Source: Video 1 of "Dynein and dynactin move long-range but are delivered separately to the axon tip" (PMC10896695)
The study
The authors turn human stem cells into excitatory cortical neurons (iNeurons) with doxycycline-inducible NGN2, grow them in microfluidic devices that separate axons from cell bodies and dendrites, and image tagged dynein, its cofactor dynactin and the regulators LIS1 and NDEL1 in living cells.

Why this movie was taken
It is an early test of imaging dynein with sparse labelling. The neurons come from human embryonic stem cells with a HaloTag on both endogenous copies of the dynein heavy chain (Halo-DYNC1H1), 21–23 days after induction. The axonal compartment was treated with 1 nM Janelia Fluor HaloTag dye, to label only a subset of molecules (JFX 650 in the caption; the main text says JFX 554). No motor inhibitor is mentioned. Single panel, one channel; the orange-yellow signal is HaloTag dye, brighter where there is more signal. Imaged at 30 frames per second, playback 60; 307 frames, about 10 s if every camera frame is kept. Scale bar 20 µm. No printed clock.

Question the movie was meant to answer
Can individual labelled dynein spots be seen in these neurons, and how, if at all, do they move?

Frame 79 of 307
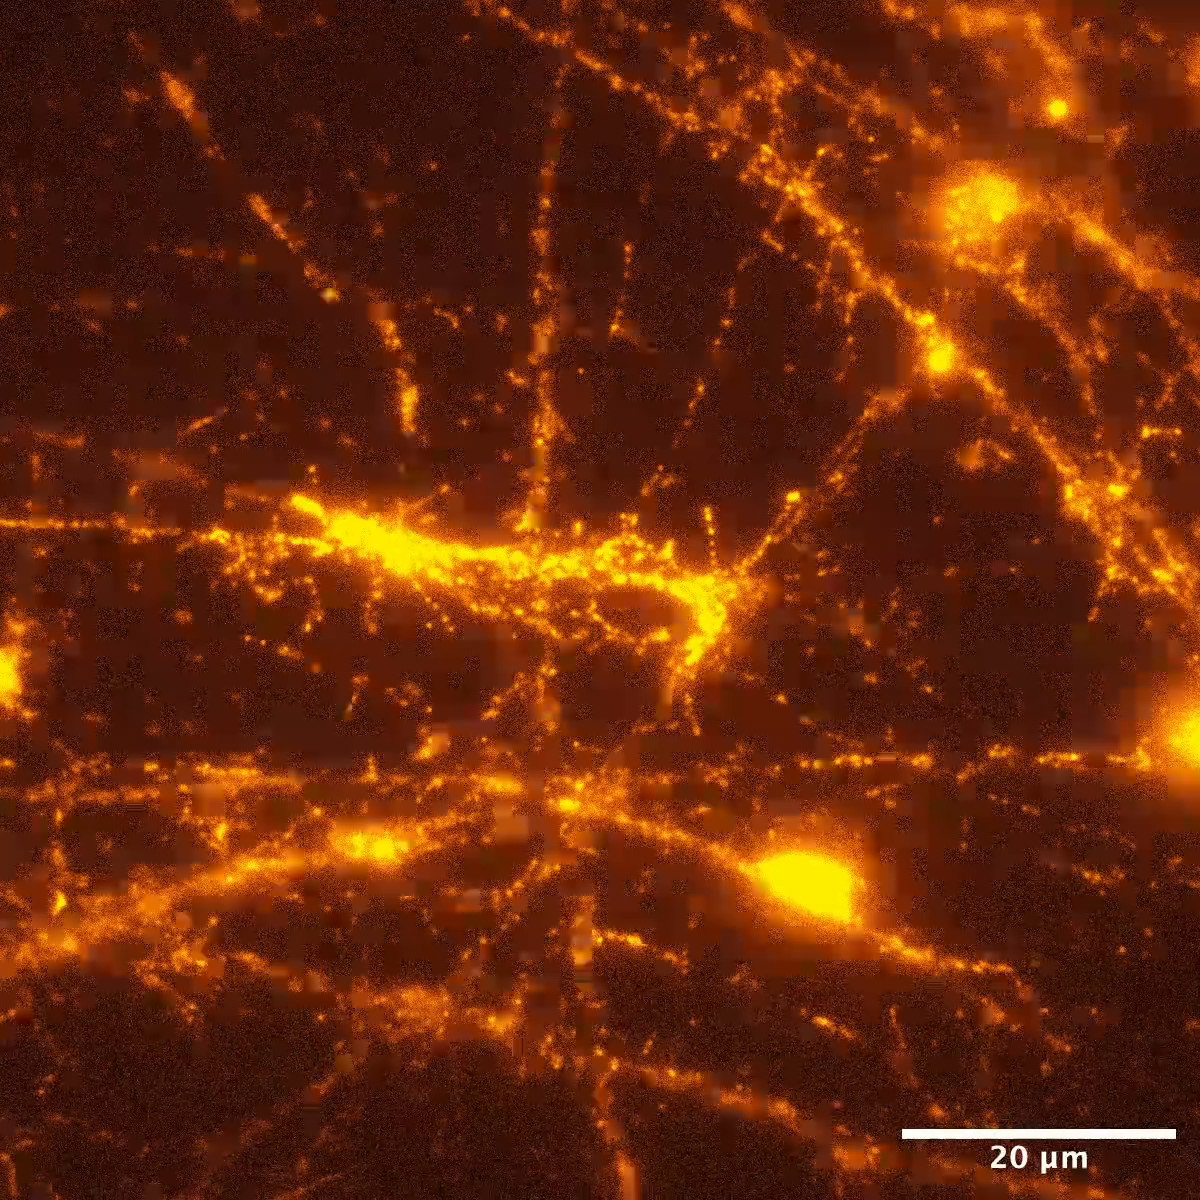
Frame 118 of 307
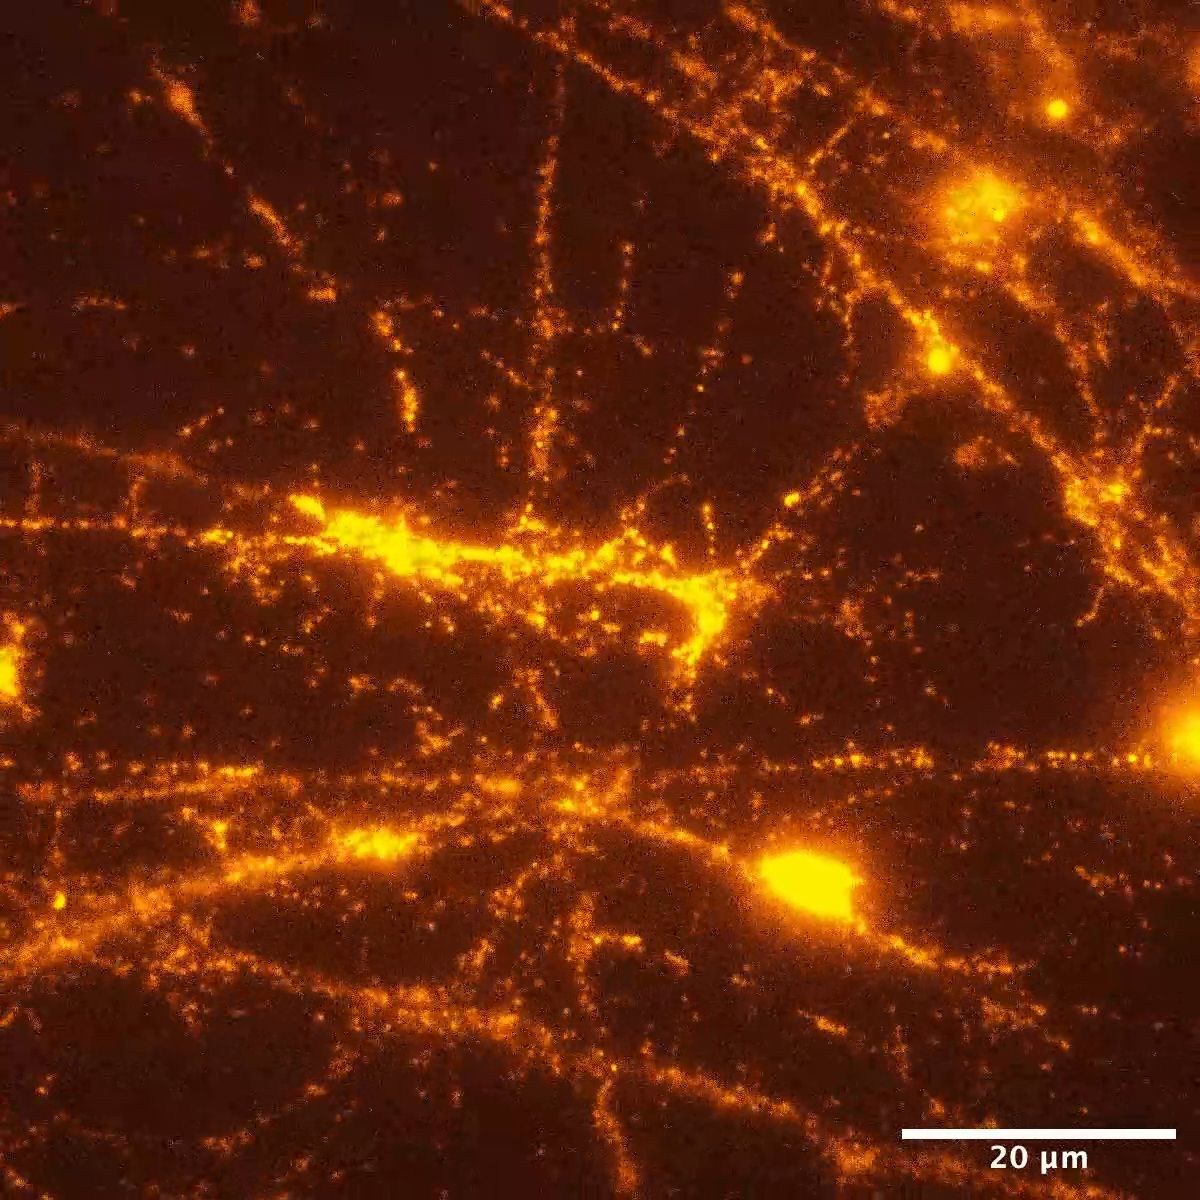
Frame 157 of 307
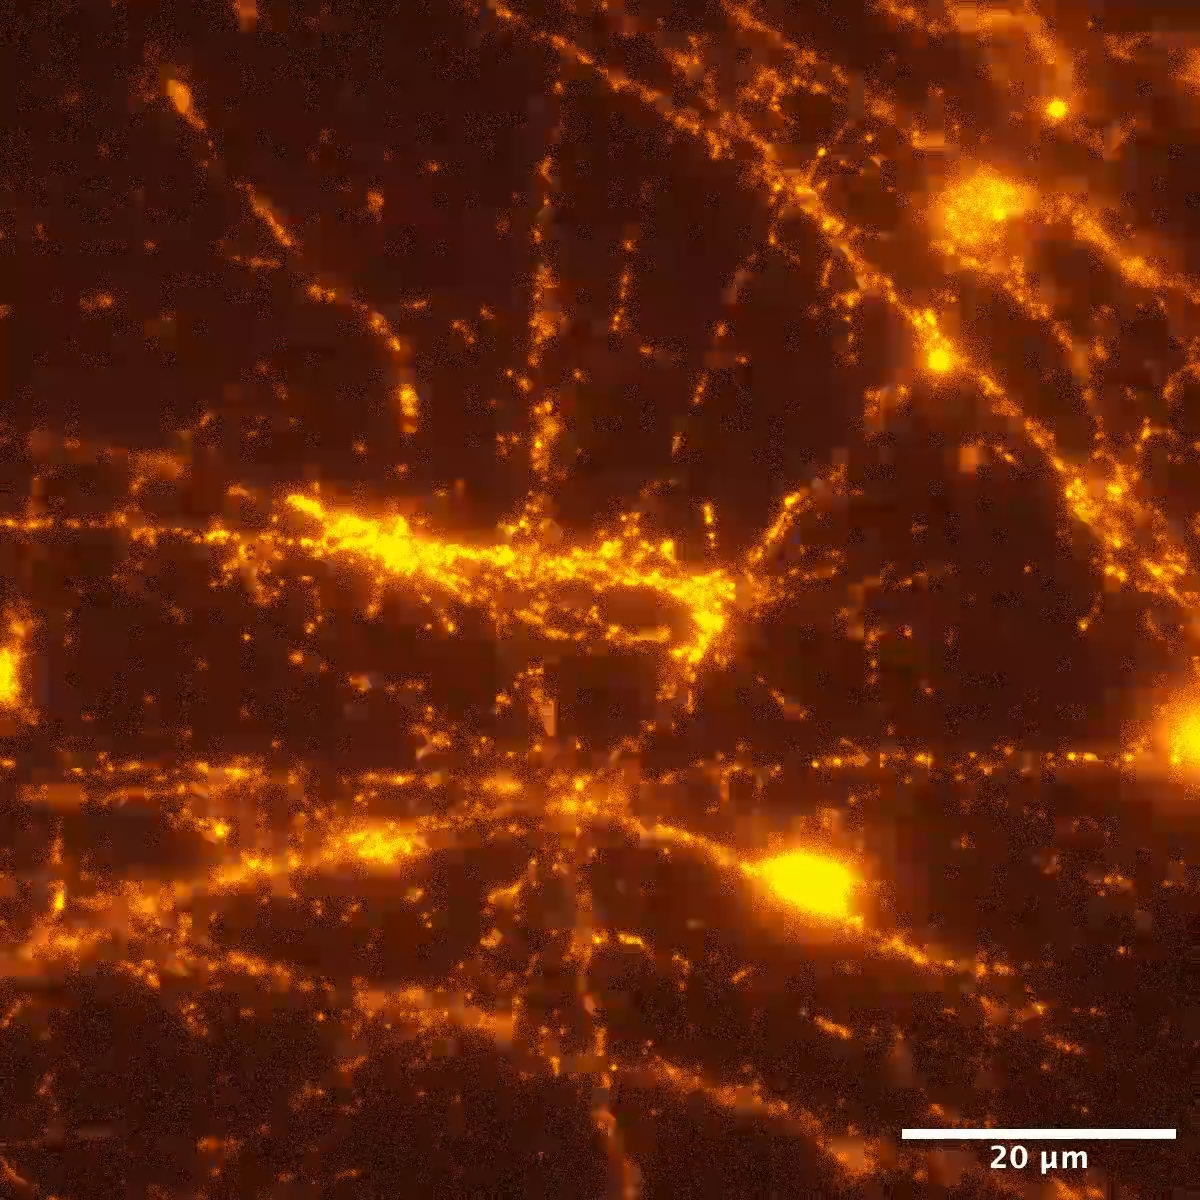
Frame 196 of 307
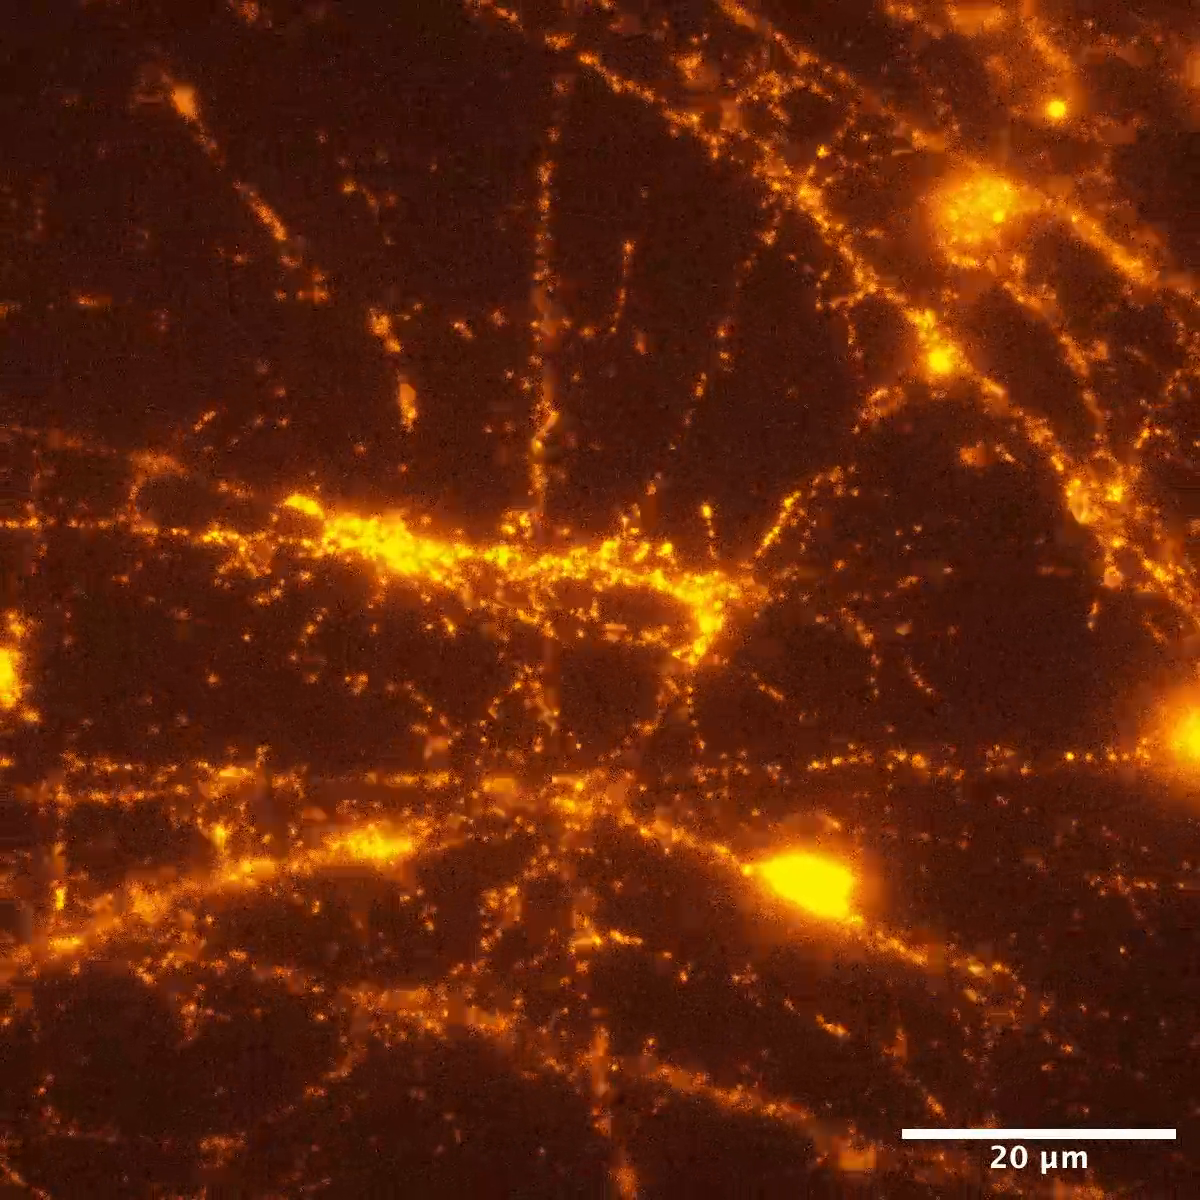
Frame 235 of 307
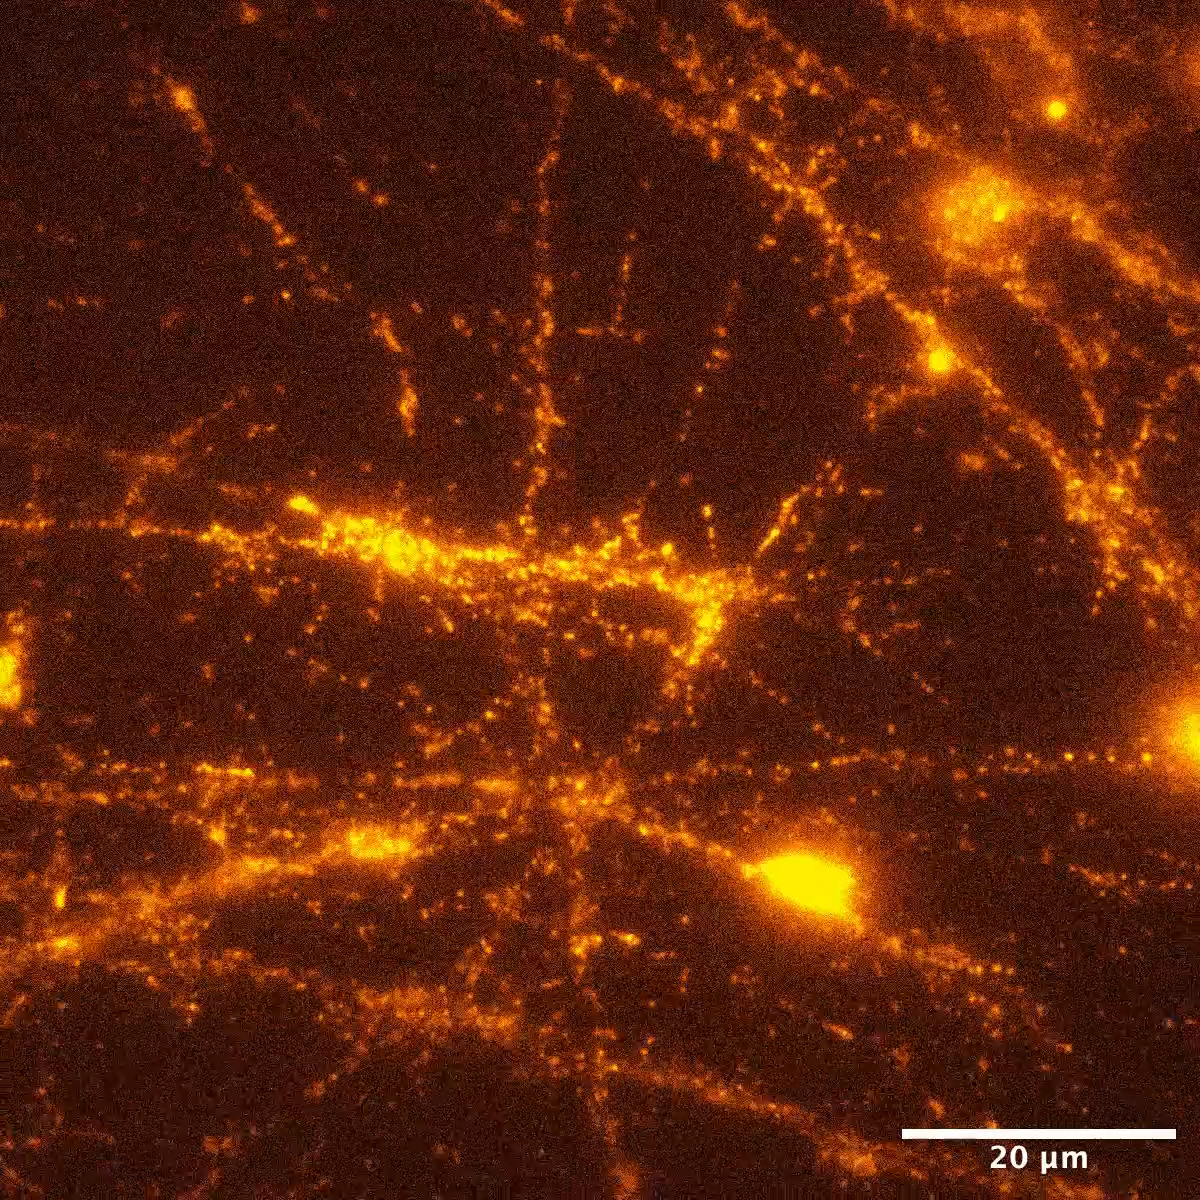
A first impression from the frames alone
Moving dynein seems to stop at places where dynein is already held. Seen: one mobile spot merges with a cluster, another joins a docked bead, and the late steady mover slows beside a site where another dynein sat, while the bright beads keep their positions. Inference: the beads may be capture sites that take up dynein repeatedly, such as a stationary organelle, a microtubule end or a varicosity. Chance encounters in a crowded thin tube, and the ease of noticing stops at bright beads, could give the same impression.

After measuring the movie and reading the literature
Moving dynein shows no proven docking sites
In one 10-second movie of human neurons, moving dynein spots do meet spots that are held still, but only 20 of 95 stops fell where dynein had been held before, against about 14 expected, and tracking errors account for part of that small excess.

Said first: the randomisation test came out slightly in favour of the reader's claim, and the test that would settle the cause, co-imaging organelles or microtubule ends, cannot be run on this one-channel movie.

The encounters are real. In the named neurite, 3 of 3 described approaches are visible, but 0 of 3 is a clear lasting capture. One spot enters a patch too crowded to resolve. A second joins a spot that had stopped at x 953; one brighter spot is seen at frame 260, and two frames later only a dim remnant. The late mover slows from 1.7 to 0.45 µm/s, but its neighbour had faded and the movie ends 13 frames later.

Over the whole field, 20 of 95 stops (21%) fell within 2.5 px of an earlier static site, against 14% for matched positions; at 4 px, 22 of 95 against 22%. Five other settings gave 23-29% against 15-16% at 2.5 px, and at 4 px the excess was also significant in four of six. In isolated regions it was absent, 1 of 30 against 9%. So a small excess exists in the tracking output.

Part of it is made by the tracker. With mobile tracks shifted in time, 7 of 26 false stops still landed on earlier static sites. That is about two per run, where the excess is about six, so it is not a full explanation. Reuse of static sites is also as common after NEM (42, 32, 23% for growing gaps) as without it (41, 31, 21%). This shows that blinking or focus changes suffice for reuse in general, but it does not test the stops themselves.

Capture predicts that beads gain a spot and keep it. Field-wide they do not: 2 of 52 encounters at 24 beads gave a lasting rise, 3.8% against 3.3% without encounter. Against this, two of four focal beads (x 778 and x 1070) brightened in raw values, near visible arrivals.

Video 3 was read by eye only; movers cross static lines and two clear pauses lie where no line was obvious. No other movie was tested for stops.

The paper shows static and diffusing tracks in Fig. S1C and measures pausing of fast movers, but I found no map of stops. The nearest opened work, single dynein in HeLa, also has stationary and moving molecules.

Verdict, for this movie only: encounters seen; preferential docking not supported; a weak preference is possible at about 13%, and its cause is untested.

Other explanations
(a) Fixed capture sites (organelle, microtubule end, varicosity), about 15%. FOR: 20 of 95 against about 14; beads x 778 and x 1070 brighten near an arrival. AGAINST: 2 of 52 encounters with a lasting rise, no more than without encounter; the clearest join is lost within two frames; 1 of 30 in the isolated subset. Untested: what any bead is.
(b) Slowing beside stationary material without binding, about 8%. FOR: the late mover, 1 event. AGAINST: neighbour already faded; movie ends.
(c) Compression artefact as the whole cause, about 3%. FOR: block and blur frames. AGAINST: meetings last many frames, away from refreshes.
(d) Attention bias to bright beads, contributory. The 3 automatic stops in the focal neurite, at (1041,760), (960,777), (726,773), are none of the long-lived bright beads; the third is the late mover.
Remainder, about 4%: other.

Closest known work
Nearest opened: PMC10798859 (passages). Single dyneins in HeLa bind microtubules from the cytoplasm, about half stationary, about 30% minus-end-directed, residence about 0.6 s. Same: single dyneins both static and moving. Differs: cell type; I saw no test of stopping at other held dyneins. Nothing established is left as new here; only the unexplained small excess.
PMC10896695 (source, opened in passages): same data, no stop-site map seen.
PMC7873188 (opened, passages): synaptic vesicle precursors pause at microtubule ends in C. elegans axons; vesicles, not single dynein. It cites Che et al. 2016, 'Cargos slow down when crossing stationary organelles' (title only, not opened).
PMC4893161 (opened, passages): axonal dynein-GFP in slow transport; no pause-site map seen.
PMC7360120 and PMC8633829 (abstracts only): ELKS1 capturing Rab6 cargo; modelled capture at dynein-rich plus ends.

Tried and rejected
- Field-wide bead brightening: 28 of 58 persistent beads rose over 20% by a contrast measure, but mean raw aperture was flat to falling while background fell. Rejected as general; x 778 and x 1070 remain exceptions.
- Lasting drops after encounters, 4 of 52 (7.7%) against 2.8%: too few to claim.
- Two spots meeting and vanishing (frames 64-65, 260-262): 2 events, compressed video, focus loss known.
- Concurrent occupation at a stop, 0 of 90: uninformative, spots within a few px are not resolved.
- V3: overlay colours hide spots; qualitative only.
- Static beads reduced to one time-shift control with hybrid tracks removed: gives no baseline for hybrids (0 stops without shift).
- Display colours are non-linear; only large steps are interpreted.

